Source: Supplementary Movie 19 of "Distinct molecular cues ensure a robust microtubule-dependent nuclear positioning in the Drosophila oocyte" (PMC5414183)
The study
The authors film living Drosophila egg chambers, dissected and kept in culture, to find out what forces and molecules control the position of the oocyte nucleus around stages 6 to 7 of oogenesis. They use live imaging, laser ablation and gene knockdown.

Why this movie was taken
It is an example of an oocyte in which Mud, the fly version of the microtubule-associated protein NuMA, is depleted by RNAi. The marker is EB1-GFP, a protein that binds microtubule plus ends; the caption says it is used to reveal the nucleus. The frames are greyscale, in a single panel, and the nucleus is probably the dark round area inside the brighter oocyte; no structure is labelled in the frames. A clock in hours is printed at lower right, from 0.00 h to 2.25 h in the last usable frame (probably decimal hours). The frame interval for this movie is not stated, and there is no scale bar. No control is shown alongside.

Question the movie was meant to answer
How does the oocyte nucleus behave over time when Mud is depleted, in terms of position, path and speed?

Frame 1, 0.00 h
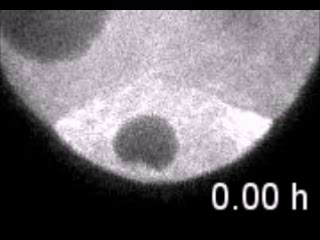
This is the posterior end of an egg chamber, where the oocyte lies between its sister nurse cells and the posterior follicle cells. EB1-GFP is concentrated in the oocyte, a bright wedge with its broad anterior membrane facing dimmer nurse cell cytoplasm; a much larger nurse cell nucleus lies further anterior. The surrounding follicle cells look dark, presumably because only the germline expresses the reporter. EB1 is largely kept out of nuclei, so the oocyte nucleus appears as a dark disc.

Around stages 6 to 7, the nucleus normally takes a central position, oscillates there, and then migrates to the junction of the anterior and lateral membranes, where its Gurken signal later specifies the dorsal side (PMC10814754). Earlier work indicates that microtubules, many growing from centrosomes behind the nucleus, push it. Mud normally lies on the nuclear envelope, mostly on the posterior side where microtubules are also nucleated (PMC10814754), so depleting it tests whether it helps set that force or its direction.

At the start, the nucleus has not migrated: it sits near the posterior membrane, slightly off the midline. Its posterior face is indented, and EB1-rich cytoplasm fills the dent, which suggests microtubules already press there despite Mud RNAi; a posterior dent also occurs in an oocyte of this study in which Mud was not depleted. Single comets and centrosomes are not resolved, so that remains an inference, and one frame cannot show movement.

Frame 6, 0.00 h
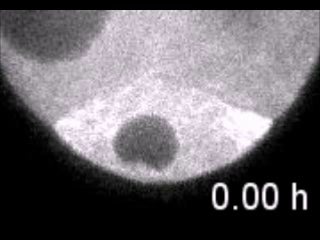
The oocyte shows no change here, because the clock still reads 0.00 h and this appears to be the same time point held on screen. The nucleus keeps the same place near the posterior membrane and the same posterior dent, and EB1-GFP stays densest in the oocyte's anterior-lateral corners, one of them much brighter than the other. Even the fine grain of the cytoplasm is repeated, whereas EB1 comets in living cytoplasm would rearrange within seconds.

This stillness therefore cannot be read as a stalled nucleus or as an effect of losing Mud. It only fixes the starting point for judging later movement: an unmigrated nucleus, with the whole depth of the oocyte between it and the anterior membrane. The brighter corner may hold more microtubule plus ends or simply more EB1-GFP, and nothing yet shows whether it has any bearing on the nucleus's route.

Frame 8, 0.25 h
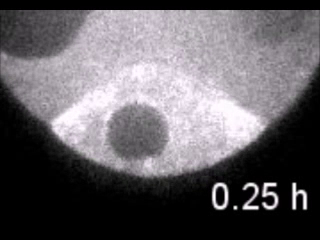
The nucleus has made at most a small start away from the posterior. The whole egg chamber drifted during these 15 minutes, so most of the nucleus's apparent shift is not migration. Measured against the posterior membrane, it gained roughly a tenth of its own diameter or less, with little sideways progress within the oocyte.

The nuclear envelope changed more than the position: the broad posterior dent has given way to a rounder outline with a small notch, and a compact EB1-GFP patch now lies just behind it. This probably means the load on the envelope shifts as microtubules grow and shrink, perhaps from centrosomes gathered there; nuclear rotation or a different optical section could also explain it.

EB1-GFP has also become stronger along the anterior margin on the nucleus's side, making the two anterior-lateral corners more alike. The anterior membrane bows further toward the nurse cells, so the nucleus is no closer to it. Mud depletion has not visibly abolished posterior indentation, although knockdown strength is unknown.

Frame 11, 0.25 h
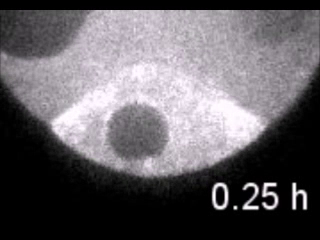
The oocyte did not change, because this is the 0.25 h time point still on display: the nucleus, its small posterior notch and the grain of the EB1-GFP signal all repeat. No nuclear pause can be inferred, and the persistence of the notch or the EB1-GFP patch behind it says nothing about how long such structures last in the living oocyte. Nuclear speed can only be judged between clock steps. If those stay about 15 minutes apart, they will catch the slow displacement of the nucleus but miss the growth and shrinkage of individual microtubules, which takes seconds to minutes.

The notch and the patch lie on the midline side of the nucleus's posterior face. If microtubules are pushing there, the force would probably point forward and toward the nearer lateral side. Whether the Mud-depleted nucleus takes that path is still to be seen.

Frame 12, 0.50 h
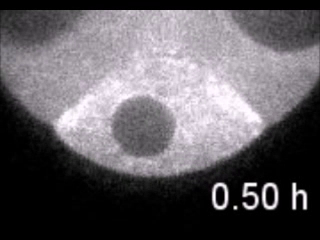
The nucleus keeps creeping off the posterior, but it does not head for the nearer side. Against the oocyte's own outline it moved forward by roughly a tenth of its diameter or less in 15 minutes, slightly widening the cytoplasm behind it, and shifted a similar distance toward the midline. That gives no support to my earlier guess that the notch marked a push toward the nearer lateral membrane.

The notch and the compact EB1-GFP patch behind it are gone, leaving a nearly round envelope, so any local load there was probably transient. However, a second nurse cell nucleus has come into view and the oocyte nucleus looks slightly larger, so the optical section has probably changed, which could account for both the lost notch and part of the sideways shift.

EB1-GFP now lines both anterior-lateral margins as bands. The anterior membrane bulges further into the nurse cell region, so the nucleus still gains no ground on it.

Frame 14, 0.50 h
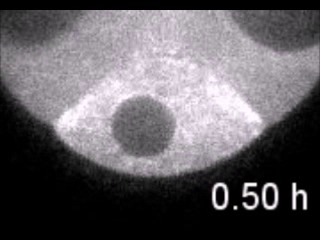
The oocyte did not change, because this is the 0.50 h time point still on display: the round nucleus, the EB1-GFP bands along both anterior-lateral margins and the cytoplasmic grain all repeat. The smooth envelope therefore counts as one observation, not as evidence that the nucleus stays free of dents.

Half an hour into the recording, the Mud-depleted nucleus has risen only slightly off the posterior membrane and is not committed to either anterior-lateral corner. That is not yet a defect: in normal oocytes the nucleus first becomes central and oscillates there, and the migration that follows takes about two hours (PMC10814754), so this nucleus may still be in the preparatory phase. EB1-GFP cytoplasm surrounds the nucleus on all sides, so microtubules could probably push on it from several directions, and a small imbalance between them would give slow, poorly directed movement like this. Without resolved comets or a control, that remains a guess.

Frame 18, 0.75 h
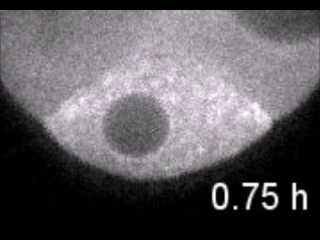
The Mud-depleted nucleus has crept to about the middle of the oocyte's depth and still shifts from side to side. It rose a further 0.05 to 0.07 of its diameter from the posterior membrane, much as before, and the cytoplasm ahead of it and behind it is now about equally deep, roughly a third of a diameter each. Relative to the midline it moved back toward its original side by about a tenth of its diameter, undoing roughly the sideways shift of the previous interval. Because the oocyte outline widened, it came no closer to the nearer lateral corner. This reversal weakens any reading of the earlier midline shift as directed travel. In normal oocytes the nucleus becomes central and oscillates before it migrates (PMC10814754), so this slow centring fits that phase; small, changing imbalances among microtubules pushing from several sides could cause it, though that remains a guess.

The nuclear envelope stays round, with no resolved posterior dent. The EB1-GFP bands have faded at both anterior-lateral margins, more on the nucleus's side, so plus ends may have become less concentrated there. However, one nurse cell nucleus has largely left view and the oocyte nucleus looks slightly larger, so a changed optical section could explain the fading, the wider oocyte and some of the sideways shift. The anterior bulge also looks flatter, which helps narrow the gap ahead of the nucleus.

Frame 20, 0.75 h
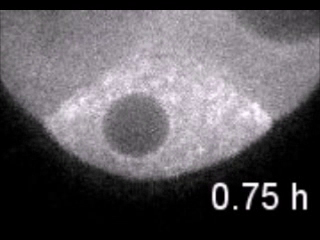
The oocyte did not change, because this is the 0.75 h time point still on display: the round nucleus, the EB1-GFP distribution and the cytoplasmic grain all repeat. It adds no evidence of a pause and no second observation of the smooth envelope.

After 45 minutes, the Mud-depleted nucleus has advanced only about a fifth of its diameter from the posterior membrane, and its sideways shifts have largely cancelled. EB1-GFP is denser in the cytoplasm ahead of the nucleus and toward the anterior-lateral corners than in the layer behind it, although the two layers are about equally deep. If that reflects plus ends rather than total EB1-GFP, microtubule growth is not visibly concentrated behind the nucleus in this plane, so a strong forward push is not evident here. However, centrosomes lying above or below this section could be missed, and slow progress may simply mean that migration has not yet begun in earnest. Without a control, neither can be assigned to Mud loss.

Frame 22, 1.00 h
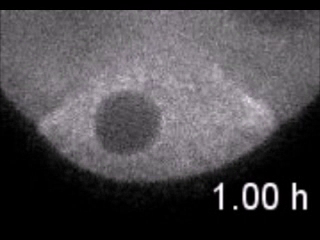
The Mud-depleted nucleus is still creeping forward and has now shifted toward its original side for a second interval. It moved a little over a tenth of its diameter away from the midline and gained roughly a tenth from the posterior membrane. This persistence weakens my reading of sideways shifts that simply cancel, although the oocyte's near corner moved outward about half as far, so the nucleus closed less than a tenth of a diameter on that corner.

Ahead of the nucleus, the cytoplasmic layer has thinned, partly through its advance and partly because the anterior membrane appears less bulged. The envelope remains nearly round with no clear posterior dent, so any push is not concentrated enough to deform it visibly here.

EB1-GFP has dimmed in both oocyte and nurse cells by similar proportions, probably through bleaching or a focus change rather than microtubule loss. The oocyte's clumps have softened, while a narrow band persists along the anterior margin farther from the nucleus, so the nucleus is not simply heading for the strongest EB1-GFP signal.

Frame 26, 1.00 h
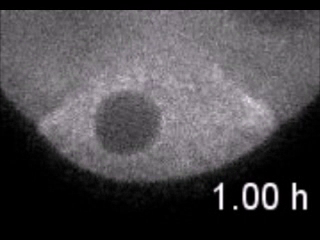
The oocyte did not change, because this is the 1.00 h time point still on display: the nucleus, the EB1-GFP band at the far anterior-lateral margin and the cytoplasmic grain all repeat. It therefore adds no evidence of a pause and no second sample of the round envelope.

An hour in, the Mud-depleted nucleus lies free in the cytoplasm, touching no oocyte membrane in this plane. Roughly 0.4 of its diameter separates it from the posterior membrane, about a quarter from the indistinct anterior border, and about 0.8 from the nearer anterior-lateral corner. It could probably still reach that corner by meeting the anterior membrane and moving along it, by following the lateral membrane, or by crossing the cytoplasm directly. In normal oocytes most nuclei meet a membrane and slide along it, and only about 8% cross directly (PMC10814754). Which surface it contacts first, if any, will show which route it follows without normal Mud levels.

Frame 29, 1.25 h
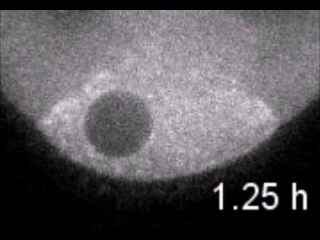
The Mud-depleted nucleus is now closing on the nearer anterior-lateral corner, its third sideways step in that direction. It moved about 0.14 of its diameter in 15 minutes while that corner stayed nearly still, so the gap shrank from about 0.8 of a diameter to roughly two-thirds. This is the clearest approach to the corner so far, and it makes random wandering less likely than slow, biased movement.

Forward progress has stopped for now: the nucleus slid sideways into the narrowing wedge, and the cytoplasm behind it thinned as the posterior-lateral membrane curves closer. It lies near the anterior margin but still touches no membrane in this plane. The envelope stays round, so no concentrated push is evident.

EB1-GFP has strengthened along the anterior margin beside the nucleus and across the cytoplasm, in the nurse cells too. That recovery argues against bleaching as the sole cause of the earlier dimming; a focus change remains likely, so local microtubule gain is unproven.

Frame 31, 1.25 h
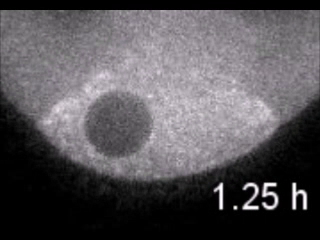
The oocyte did not change, because this is the 1.25 h time point still on display: the nucleus, the EB1-GFP-rich anterior margin and the cytoplasmic grain all repeat. The halt in forward progress therefore still rests on one 15-minute step.

The Mud-depleted nucleus now lies about equally close to the anterior and posterior-lateral margins, between a quarter and 0.3 of its diameter from each, with two-thirds of a diameter left to the corner itself. If it keeps its course down the middle of the wedge, it could meet either membrane first or both near the end, although contact above or below this plane could already exist. At its latest sideways speed, about 0.14 of a diameter per 15 minutes, it would need a little over an hour more to reach the corner. Faster travel would suggest stronger or better-directed force, and a stall would suggest that Mud loss, or simply culture conditions, limits the final approach.

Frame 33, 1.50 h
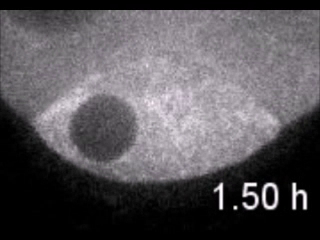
The Mud-depleted nucleus has taken its longest sideways step so far toward the nearer anterior-lateral corner. It moved about 0.2 of its diameter away from the oocyte midline in 15 minutes, but the corner itself shifted outward, so the gap closed less, from about two-thirds to roughly half a diameter. This fourth step in the same direction strengthens the case for biased movement over wandering.

The nucleus neither rose nor fell appreciably against the posterior outline. Its sideways travel into the wedge thinned the posterior-lateral layer from a little under 0.3 to about 0.2 of a diameter, because that membrane curves in toward the corner. The anterior layer is about a quarter of a diameter, so both margins remain similarly close, and it has touched neither in this plane.

EB1-GFP along the anterior margin beside the nucleus has consolidated from clumps into a straighter band, so plus ends may be gathering there, though the shifted nurse cell nucleus suggests the section changed. The trailing side of the envelope shows no clear dent, so any push from the midline side, still a guess, is not visibly deforming it.

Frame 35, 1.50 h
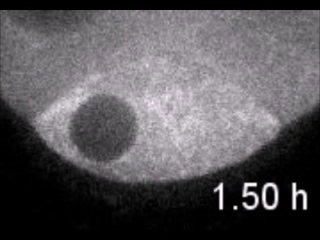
The oocyte did not change, because this is the 1.50 h time point still on display: the nucleus, the straight EB1-GFP band along the near anterior margin and the cytoplasmic grain all repeat. It adds no evidence of a pause and no second sample of the round envelope.

My earlier estimate of a little over an hour to the corner was too long, because it had the nucleus reach the very tip. The anterior and posterior-lateral membranes meet there at roughly 80 degrees, so a round nucleus would touch both while its edge was still a quarter to a third of its diameter from the tip. With about half a diameter left now, the Mud-depleted nucleus is probably only one or two steps from being seated, unless the corner keeps moving outward. Slowing after that would more likely reflect contact with the membranes than weak force, whereas a stop before contact would be more informative about the knockdown.

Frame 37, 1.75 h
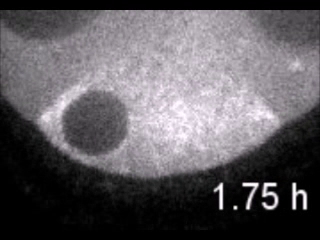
The Mud-depleted nucleus is almost seated in the nearer anterior-lateral corner. It took a fifth step that way, moving about 0.15 of its diameter from the oocyte midline. The corner also moved inward this time, so the remaining gap fell from about half to roughly a third of a diameter. That is close to the limit set by the wedge, so the slight slowing is not evidence of weak force.

The layer between the nucleus and the anterior margin thinned from about a quarter to a little under a fifth of a diameter, and the posterior-lateral layer is about 0.15. The nucleus is therefore being received by both margins almost symmetrically, and EB1-GFP cytoplasm still separates it from both membranes here.

EB1-GFP brightened most in mid-oocyte and the far corner, not against the nucleus's trailing face, where the envelope stays undented. More plus ends could be growing there, but nurse cells brightened too and two of their nuclei entered view, so a focus change probably contributes.

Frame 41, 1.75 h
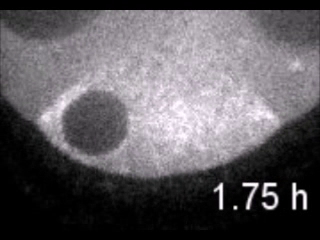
The oocyte did not change, because this is the 1.75 h time point still on display: the nucleus, the thin EB1-GFP layers around it and the cytoplasmic grain all repeat. It adds no evidence that the nucleus has stopped.

The held view does show that the Mud-depleted nucleus is slightly straighter on the face beside the anterior margin, where a dense EB1-GFP band fills the narrow gap, while the trailing face stays rounded. If real, this flattening may mean the nucleus is starting to be squeezed against the anterior cortex, with microtubules in the gap acting as a cushion or pulling on it. It is close to the limit of resolution, however.

Over the last three steps the nucleus covered about half its diameter in 45 minutes, faster than in the first hour. Low Mud has therefore not prevented a directed approach to the corner, although without a control its speed cannot be called normal.

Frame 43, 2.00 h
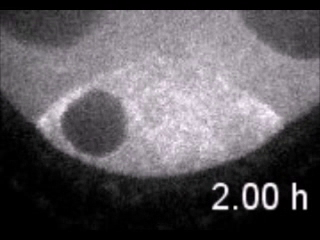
The Mud-depleted nucleus has nearly stopped, probably because it is now seated in the anterior-lateral wedge. It shifted only about 0.02 of its diameter from the oocyte midline, against 0.15 in the previous step, and a little over a third of a diameter still separates it from the corner tip. That is close to the geometric limit, so the abrupt slowing suggests resistance from the converging membranes rather than a failing force, although thin EB1-GFP layers still line both margins and one interval cannot establish anchoring.

The envelope has become slightly angular: the face along the anterior margin remains straight, and the trailing face now looks flatter. Confinement in front and microtubule pushing from behind could produce this, and EB1-GFP has risen modestly beside the anterior part of the trailing face. However, the mid-oocyte clumps have softened and a nurse cell nucleus looks larger, so a changed optical section could contribute to both.

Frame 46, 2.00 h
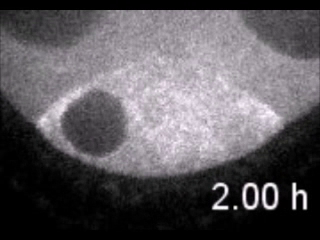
The oocyte did not change, because this is the 2.00 h time point still on display: the nucleus, its slightly angular outline and the EB1-GFP grain all repeat. The near-stop therefore still rests on one 15-minute step.

The corner's two membranes meet at just under 80 degrees, so a round nucleus could come within about 0.3 of its diameter of the tip, and this one is at nearly 0.4. The Mud-depleted nucleus thus has little room left, and EB1-GFP layers about 0.15 of a diameter thick line both sides, possibly packed with microtubules that keep it off the cortex.

My question of which membrane it would touch first has had no clear answer: the nucleus rose by about 0.3 of its diameter in the first hour, then crossed sideways between the two margins without visible contact. In this plane that most resembles the direct route through the cytoplasm, taken by about 8% of normal nuclei (PMC10814754). Contact outside this plane remains possible, so the class is not firm, nor can one oocyte's route be attributed to Mud loss.

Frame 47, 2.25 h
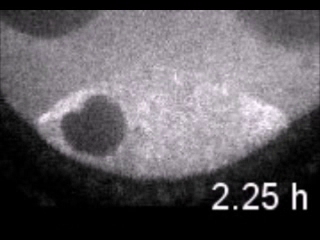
The Mud-depleted nucleus has stayed seated near the anterior-lateral corner, and its envelope now carries a sharp dent facing the anterior margin. Its centre moved no more than a few hundredths of its diameter, so the near-stop now rests on two intervals. The straight anterior face has become a notch roughly a tenth of a diameter deep, making the nucleus heart-shaped, and the dense EB1-GFP band beside it fills the notch.

Microtubules in that gap may be pushing back on the nucleus and helping to balance whatever drove it in, so the converging membranes need not be all that flattened and stopped it. The notch is not by itself a sign of Mud loss: two oocytes of this study in which Mud was not depleted also dent on the face toward the anterior membrane as the nucleus nears its corner. Nurse cell nuclei shifted too, so a changed section may have exposed an existing dent.

Overall, after a slow, indirect start, the nucleus moved faster and settled in about two hours. Low Mud therefore blocked neither arrival nor indentation here, though knockdown strength is unknown.

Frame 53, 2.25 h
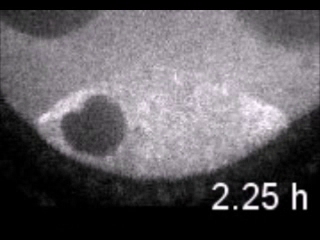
The oocyte did not change, because this is the 2.25 h time point still on display: the heart-shaped nucleus, the EB1-GFP band filling its notch and the cytoplasmic grain all repeat. The dent therefore remains a single observation, and whether it lasts or later dislodges the nucleus is unknown.

The notch lies on the anterior, corner-facing side, so a microtubule push there would drive the nucleus toward the posterior and the midline. The posterior-lateral cortex, close behind a thin EB1-GFP layer, could resist the first component, but only cytoplasm lies on the midline side. If the nucleus is truly holding its place, microtubules or viscous drag there probably oppose the second, although the dent may simply be too recent to have moved it.

The recording began with a posterior dent and ends with an anterior one. Centrosomes need not have changed sides: in an oocyte of the same study with Mud not depleted, an anterior dent appeared near the corner while the posterior dent was still there, and dents did not line up with the direction of travel. A dent is therefore a weak guide to net force, with or without Mud.

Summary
In the oocyte, microtubules push the nucleus to an anterior-lateral corner, where its Gurken signal later sets the dorsal side. Mud normally lies on the nuclear envelope, mostly on the posterior side where microtubules are also nucleated (PMC10814754), so its loss could alter the force or its direction. EB1-GFP fills the oocyte cytoplasm and leaves the nucleus as a dark disc.

At 0.00 h the nucleus sat near the posterior membrane with a posterior dent. Until 0.75 h it became round, rose about a fifth of its diameter to the middle of the oocyte's depth, and shifted from side to side. This resembles the centring and oscillation that precede normal migration (PMC10814754). From 0.75 to 1.75 h it moved steadily toward the nearer anterior-lateral corner, fastest from 1.25 to 1.50 h at about 0.2 diameters per 15 minutes. By 2.00 h it had almost stopped, with little room left in the wedge. At 2.25 h it held that place with a sharp new dent on its anterior, corner-facing side. Centrosomes and individual microtubules were not resolved, so the forces are inferred.

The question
The movie answers partly. In this oocyte under Mud RNAi, the nucleus still moved from near the posterior (0.00 h) to near an anterior-lateral corner (1.75 to 2.25 h) in about two hours, the time quoted for normal migration (PMC10814754). Its path began with slow centring (0.00 to 0.75 h), then crossed the cytoplasm sideways between the anterior and posterior-lateral membranes (1.00 to 1.75 h), without visible contact with either. That resembles the direct route, which only about 8% of normal nuclei take (PMC10814754). Its speed averaged about 0.16 diameters per 15 minutes from 0.75 to 1.75 h, then fell nearly to zero by 2.00 h. An oocyte of the study with Mud not depleted, on the same direct route, covered roughly 0.1, so this nucleus was not visibly slow. There is no scale bar; if the nucleus is 8 to 12 micrometres across, as in two sister movies, its peak was roughly 7 to 10 micrometres per hour. Across many oocytes, Mud loss is reported to slow the nucleus and alter its paths, while stronger failure needs loss of centrosomes as well (PMC10814754). With one oocyte, one plane and unknown knockdown strength, this movie shows that arrival is possible, not how much Mud normally contributes.

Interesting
First, the nuclear dent faced the posterior at 0.00 h and the anterior margin at 2.25 h, each filled with EB1-GFP cytoplasm. Two oocytes with Mud not depleted also dent toward the anterior membrane near the corner, one of them while still dented posteriorly. The anterior dent is therefore probably part of ordinary arrival and not a Mud defect; its cause is a guess. Imaging centrosomes and the envelope in 3D, then ablating microtubules in the corner, would test it.

Second, a thin EB1-GFP layer, roughly 0.15 of a diameter, still separated the seated nucleus from both membranes. Microtubules there might cushion or hold it. I am moderately sure of the gap in this plane, but not of its role. A membrane marker with z-stacks, and local microtubule depolymerisation, would help.

Third, the oocyte became wider and its anterior bulge flattened between 0.50 and 1.25 h, as sideways movement became consistent. Changing oocyte shape might guide the nucleus, or the section may have shifted; confidence is low. Volumetric imaging with membrane and nuclear markers, in controls and knockdowns, could separate these.

